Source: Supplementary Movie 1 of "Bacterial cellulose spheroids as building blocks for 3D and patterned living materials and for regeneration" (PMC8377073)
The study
The authors grow the cellulose-producing, non-motile bacterium Komagataeibacter rhaeticus in shaking culture to obtain millimetre-scale cellulose spheroids, ask under what conditions these form, and test their use in living materials.

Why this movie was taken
To watch cellulose production by cells growing at low density. Cells were loaded into a CellASIC ONIX microfluidic plate at 30 °C, with continuous flow (1 psi) of HS medium containing 2% glucose and 0.001% Fluorescent Brightener 28 (calcofluor). Filming began after 24 h in the plate. This is not the shaking culture used to make spheroids. No fluorescent-protein strain is mentioned for this experiment. Single panel: bright field (grey) overlaid with the DAPI channel (blue), where blue reports stained cellulose. The regularly spaced dots and large square outlines are not described in the paper. Images were taken every 2 min for 2 h according to the methods; the file has 50 frames and no printed clock, so exact frame times are unsure. Scale bar appears to read 20 µm.

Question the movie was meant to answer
Where does cellulose appear relative to the bacteria, and how do the cells and the cellulose change over time?

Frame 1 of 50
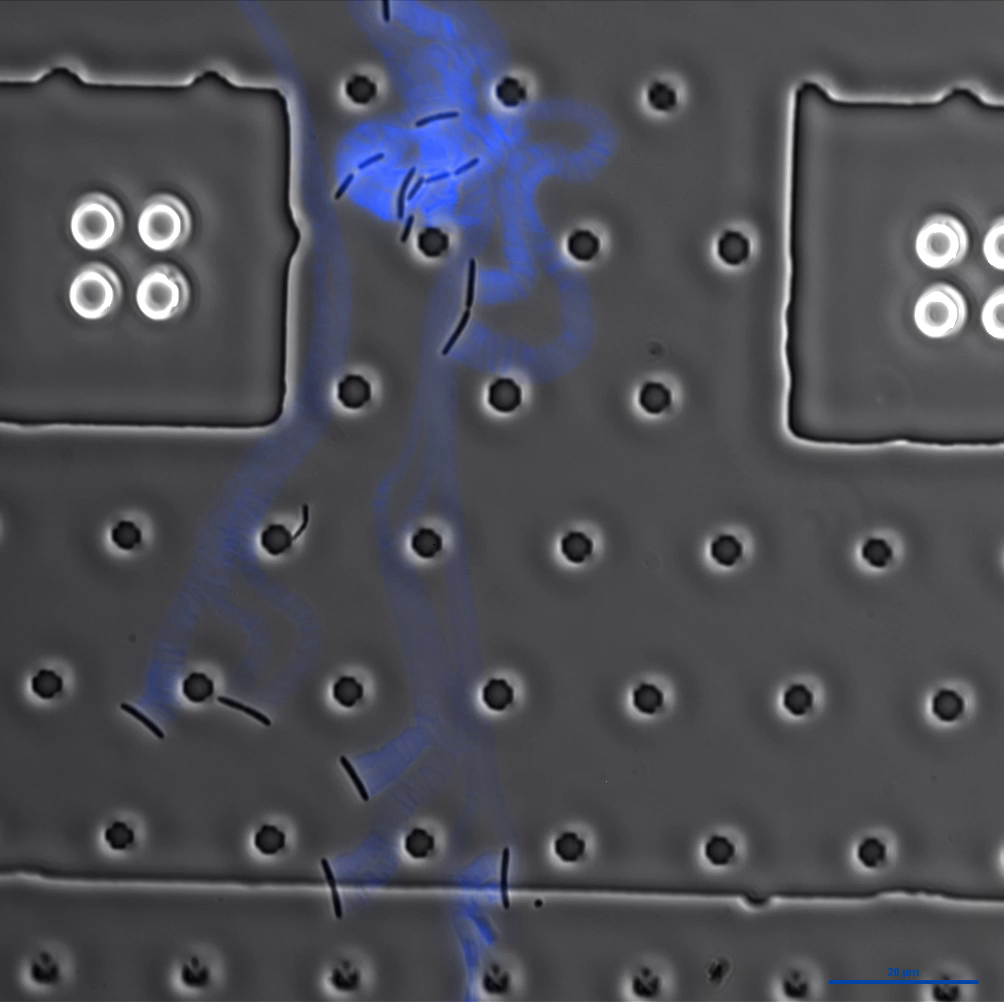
Each *Komagataeibacter rhaeticus* cell spins cellulose from glucose. In related cellulose producers, synthase complexes lie in a row along the cell's long axis; they polymerise UDP-glucose, under cyclic-di-GMP control, and export glucan chains that assemble into fibrils outside the cell. Calcofluor binds these chains, so its signal marks accumulated cellulose rather than synthesis rate, and the dye can itself hinder crystallisation and perhaps broaden the product.

After 24 h, the few dark rods already sit within or beside an extensive cellulose network. Several isolated cells lie broadside at the end of a band about as wide as the cell is long, with cellulose on only one flank. This fits export along the cell's length rather than from a pole. The bands lead back across the chamber, some looping, so they are probably records of where cells have been. Upstream or downstream cannot be told here. In the brightest mass, several shorter rods lie among folded, overlapping cellulose, while an end-to-end pair below it suggests recent division. One bent rod against a post shows no obvious band.

The movie can test whether bands lengthen at the cell flank and whether extrusion pushes these non-motile cells forward. Flow could also displace cells or cellulose, and one frame cannot separate these.

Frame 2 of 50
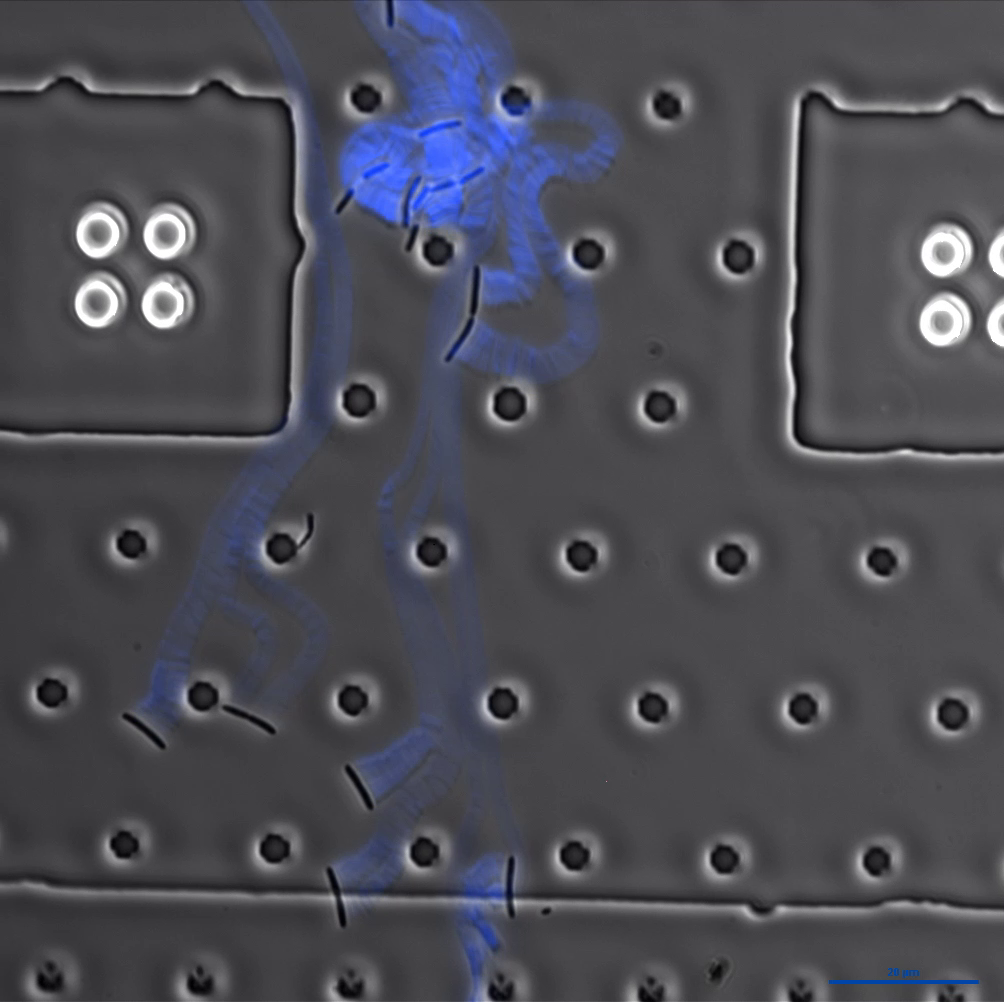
The cellulose-making cells have mostly held their places, with at most small advances. The whole field, posts included, shifted together, so only movement relative to the posts counts. On that basis, the outermost rod at the edge of the dense mass slid about 1 µm away from the mass, mainly along its own axis. The cell ending the leftmost band moved perhaps 0.5 µm broadside, away from its cellulose. The broadside step would suit extrusion pushing the cell forward; the lengthwise slide could instead come from growing neighbours, shifting cellulose or flow. Most other cells stayed put, so motion is not uniform.

The cellulose is in sharper focus, so its greater detail need not mean new synthesis. Fine cross-bands now show along several strips, roughly parallel to the cell at the end, most clearly in the loop beside the end-to-end pair. They could be compression folds, formed where new cellulose is pushed against older material, or variations in output over time.

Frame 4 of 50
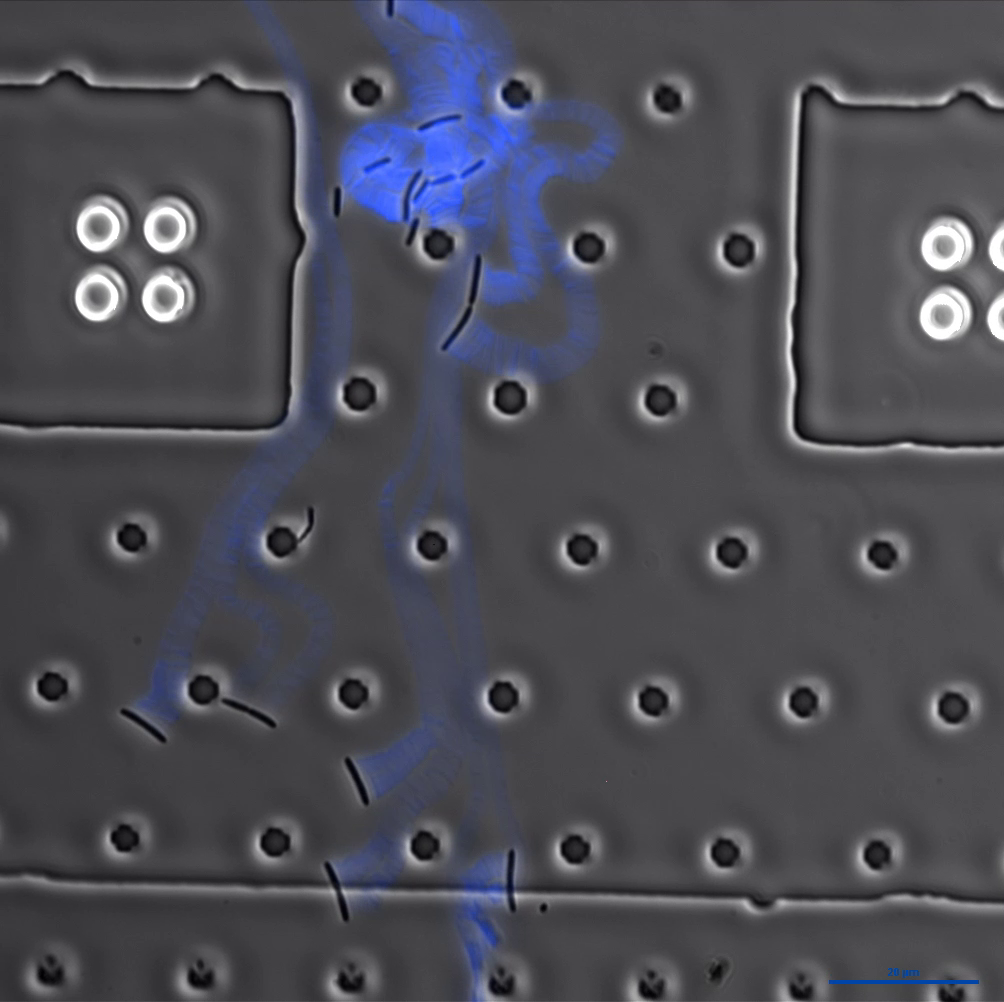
The loosely held cells are shifting and turning, and one loop of older cellulose is being pushed outward. The outermost rod first slid farther from the dense mass, then swung roughly 35° clear of it, moving about 1.5 µm in all relative to the posts. With no visible band on its flank, this looks more like a weakly anchored cell pushed or carried by flow than one driven by its own extrusion, though a thin cellulose tether could go unseen.

The lower cell of the end-to-end pair moved almost 1 µm broadside, away from its loop, while its partner shifted mainly lengthwise. This broadside step is what flank extrusion predicts, but a push from the partner is possible. Two band-ending cells farther from the mass pivoted slightly, perhaps through uneven extrusion or anchorage along their length; others held still. Among these is the notched pair beside the leftmost band, yet its outer loop bulged about 0.6 µm sideways while the loops near the mass stayed fixed. New cellulose fed in behind a held pair would do this, though flow could help. The stain layer did not shift with the posts, so submicron cell–cellulose gaps still cannot be trusted.

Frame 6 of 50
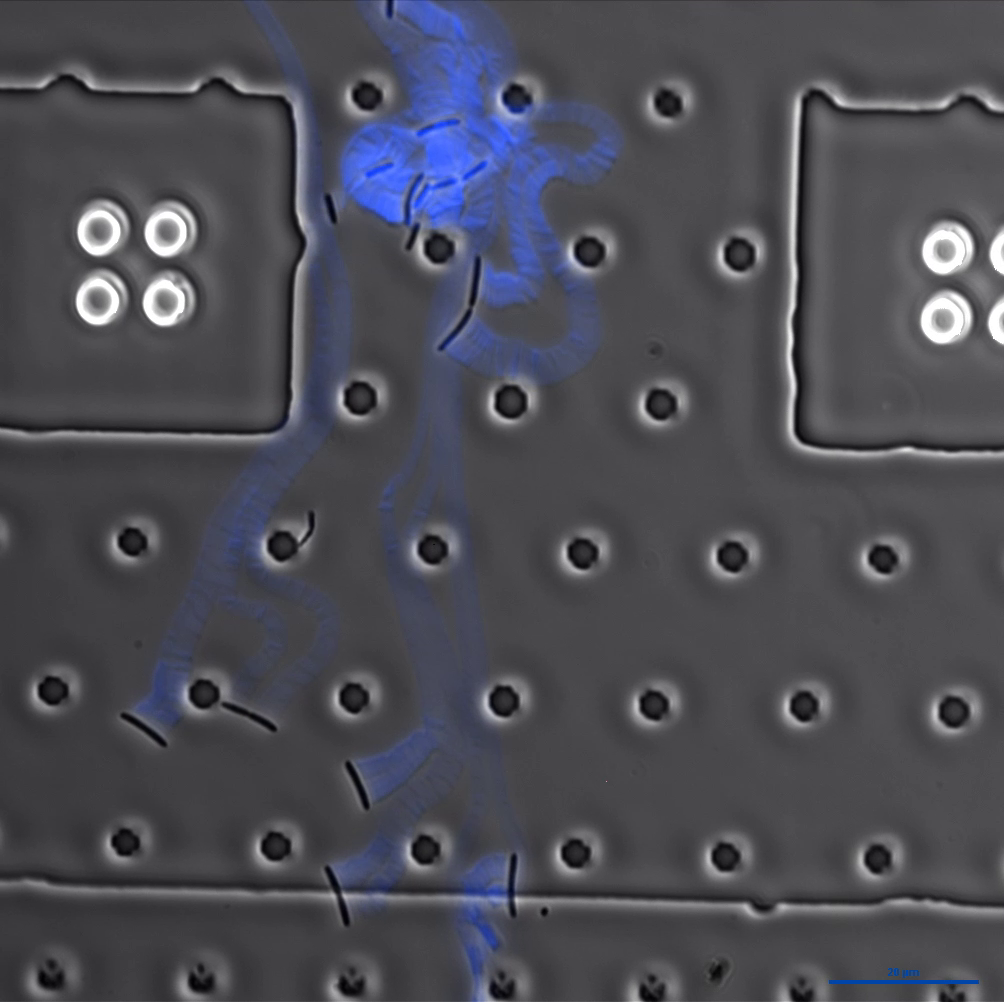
The outermost cell is now moving as cellulose extrusion predicts. It advanced about 1 µm relative to the posts, mostly broadside and away from the dense mass, in two similar steps, and turned a further 15–20°, mainly in the second. A very faint haze may lie on the side facing the mass. The previous note's preference for a weakly anchored cell carried by flow now looks less secure: this cell may be spinning a thin ribbon from that flank, turning because export or anchorage is uneven along its length. Flow acting on a tethered cell remains possible.

The lower cell of the end-to-end pair also continued broadside, roughly 0.5 µm away from its loop, while its partner barely moved. Motion repeated in one direction fits steady flank output better than random jostling. Cells ending the bands farther from the mass essentially held position, but stillness does not mean idle synthases: behind the pair beside the leftmost band, the outer loop bulged another 0.6 µm or so while loops elsewhere stayed fixed. Cellulose added by a held pair probably pushes the ribbon back instead of the cell forward.

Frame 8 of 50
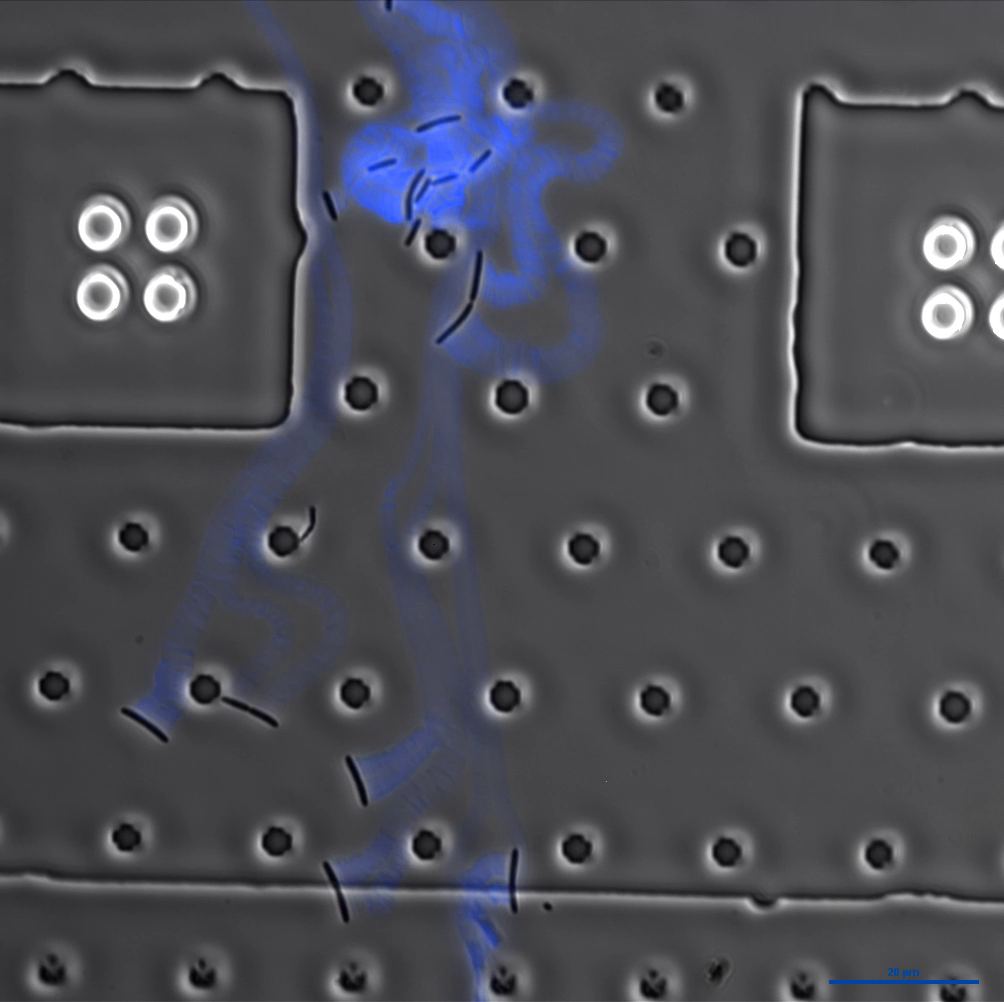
Movement of the cells has slowed and become uneven, but cellulose is still being fed in behind at least one held pair. Relative to the posts, the outermost rod drifted only about 0.3 µm farther from the dense mass and barely turned, against about 1 µm over the previous interval. Its output may be fluctuating, or it may be meeting resistance from the older band beside it. Beside the leftmost band, by contrast, the outer loop bulged about 1 µm while its pair stayed put, so a slower cell need not mean less cellulose.

The lower cell of the end-to-end pair swung its free end about 0.5 µm away from its loop while the shared end stayed put. It is probably still joined to its sister, which turns a broadside push into a pivot. Two band-ending cells farther from the mass also edged away from their cellulose, by about 0.3 µm, near the limit of what can be measured.

One cell in the mass slid roughly 0.7 µm mainly lengthwise and turned about 10°, more likely carried by shifting cellulose or pushed than driven by its own flank. The cross-bands look fainter because the stain is defocused, not because cellulose was lost.

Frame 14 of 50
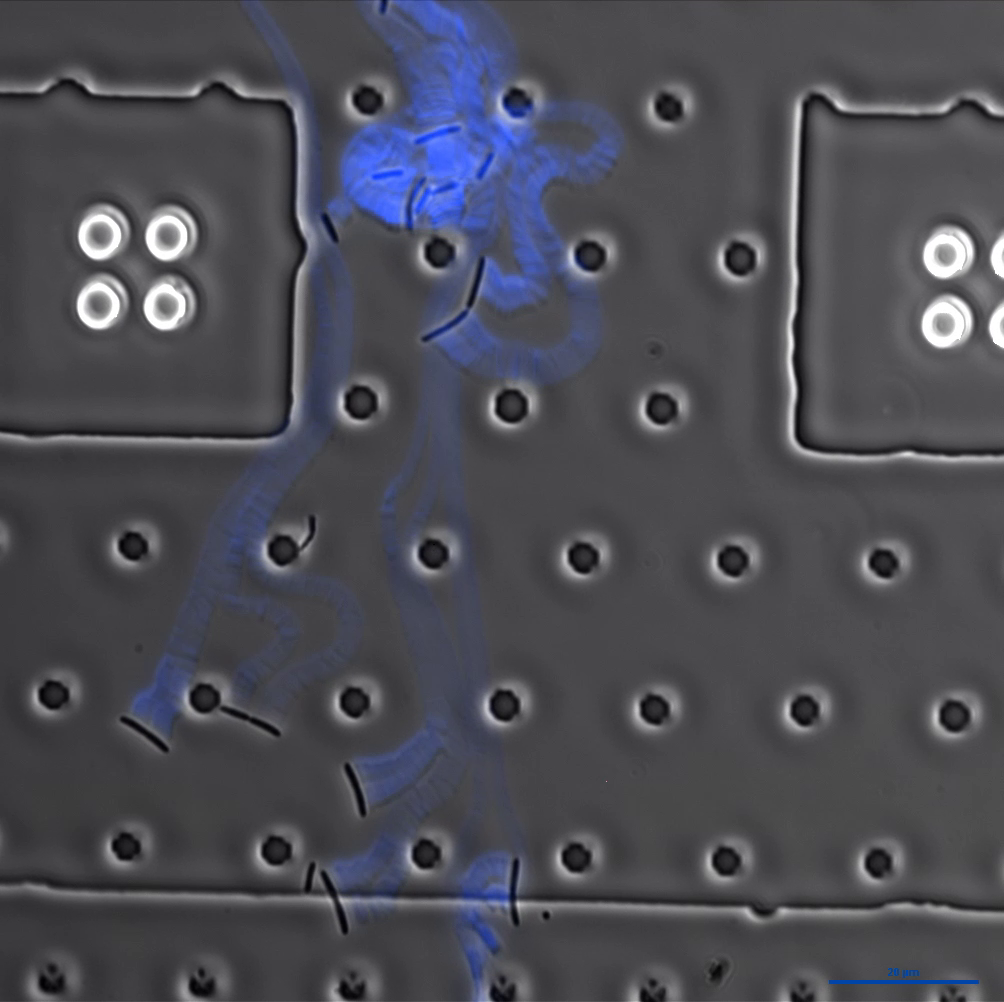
The flow has torn one cell loose, while cells holding cellulose resist it. A short rod at the lower edge of the dense mass vanished, and a similar rod appeared about 40 µm away in the next frame, then lodged beside a band-ending cell one frame later and stayed. It is almost certainly the same cell, so this was capture and not division. Its path shows what the first note could not: flow runs from the mass toward the band-ending cells, whose ribbons trail upstream.

The outermost rod now has a short cellulose strip linking it toward the mass. It slid gradually about 1.7 µm, mostly lengthwise and downstream, so drag probably sets its direction while its own output lengthens the strip. By contrast, the lower sister of the pair swung its free end over 2 µm away from its loop, partly upstream. Simple drag would not do that; accumulating cellulose pushing its flank probably would.

Most band-ending cells barely moved, yet the outer loop behind the pair beside the leftmost band bulged another 2 µm, so its output probably goes into folding the ribbon. Two cells inside the mass turned by 10–15°, as if levered by cellulose packing around them.

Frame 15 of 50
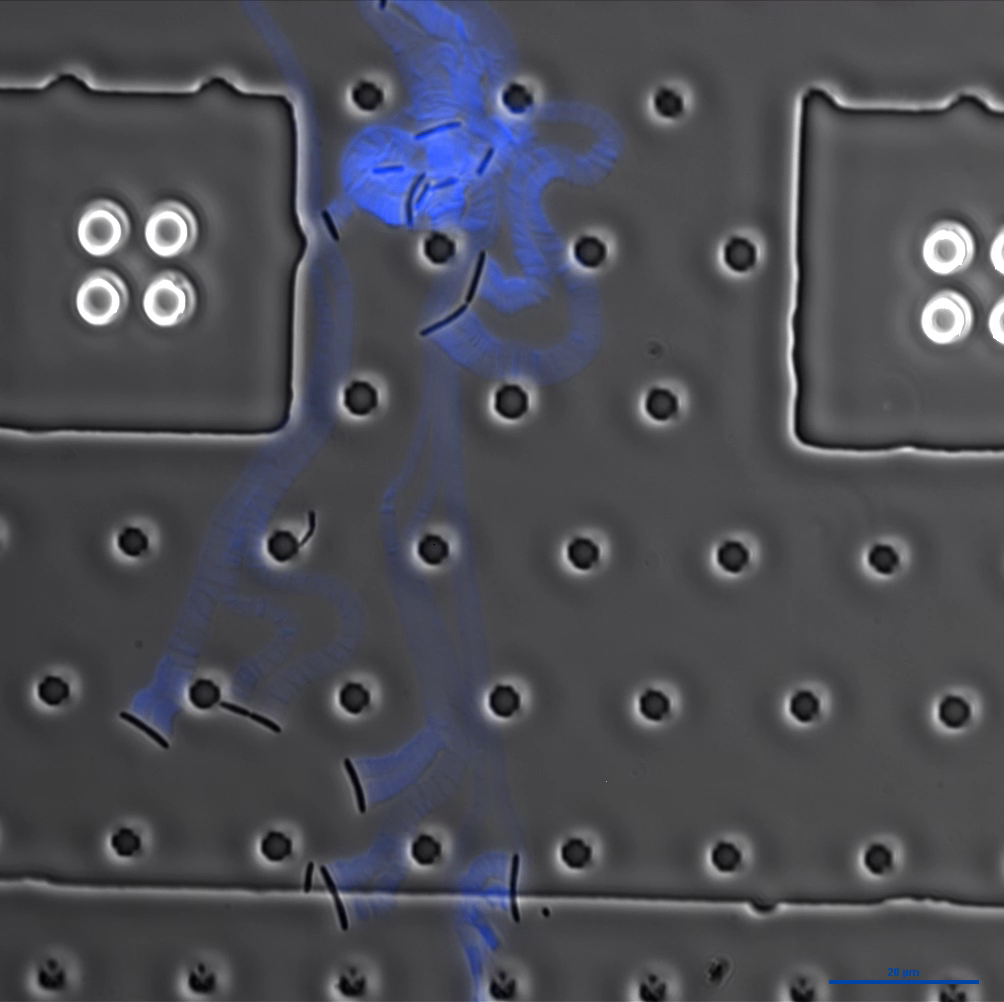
The system is nearly quiet over this single step: the cellulose network keeps its layout and most band-ending cells hold position relative to the posts. Their anchorage evidently withstands the flow, and any cellulose they added in about 2 min is too little to displace them measurably.

The clearest movement is in the lower sister of the end-to-end pair, whose free end swung another 0.4 µm or so, again broadside, away from its loop and partly upstream. The step is small, but its direction matches earlier ones, as continued flank output would predict. The sisters still meet at the bend, so a push from the partner remains possible.

The captured rod stays beside its neighbour but has slipped roughly 0.5 µm downstream, near the measurement limit. With no ribbon visible, it is probably held by weak contact rather than its own cellulose. The cross-bands look fainter because focus slipped, so they do not show lost cellulose.

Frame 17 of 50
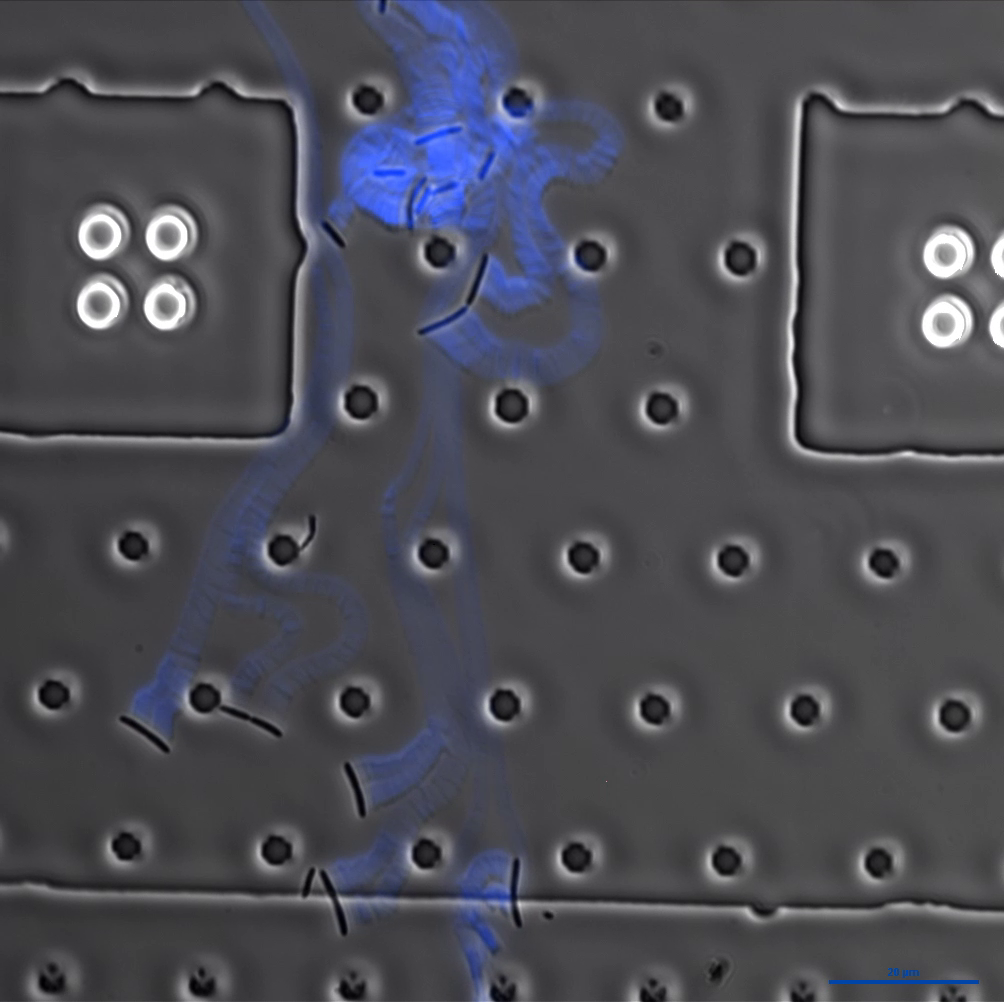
The outermost cell is being reoriented on its cellulose tether. Relative to the posts it slid about 0.8 µm downstream and turned roughly 15° in two similar steps, so its flank now faces the strip leading back to the dense mass more squarely. The end nearest the wall moved downstream while the other swung away from the wall. Drag pulling the tether into line would do this, and probably explains why other ribbon-ending cells lie broadside. Uneven export along the flank could add to the turn.

The lower sister of the end-to-end pair pivoted another 5° or so about the shared end, its free end rising about 0.7 µm upstream, away from its loop. Steady motion against the flow still favours a push from accumulating cellulose, although no new stained material can be resolved.

The captured rod tilted about 10° without leaving, so its contact is loose. The other band-ending cells held still.

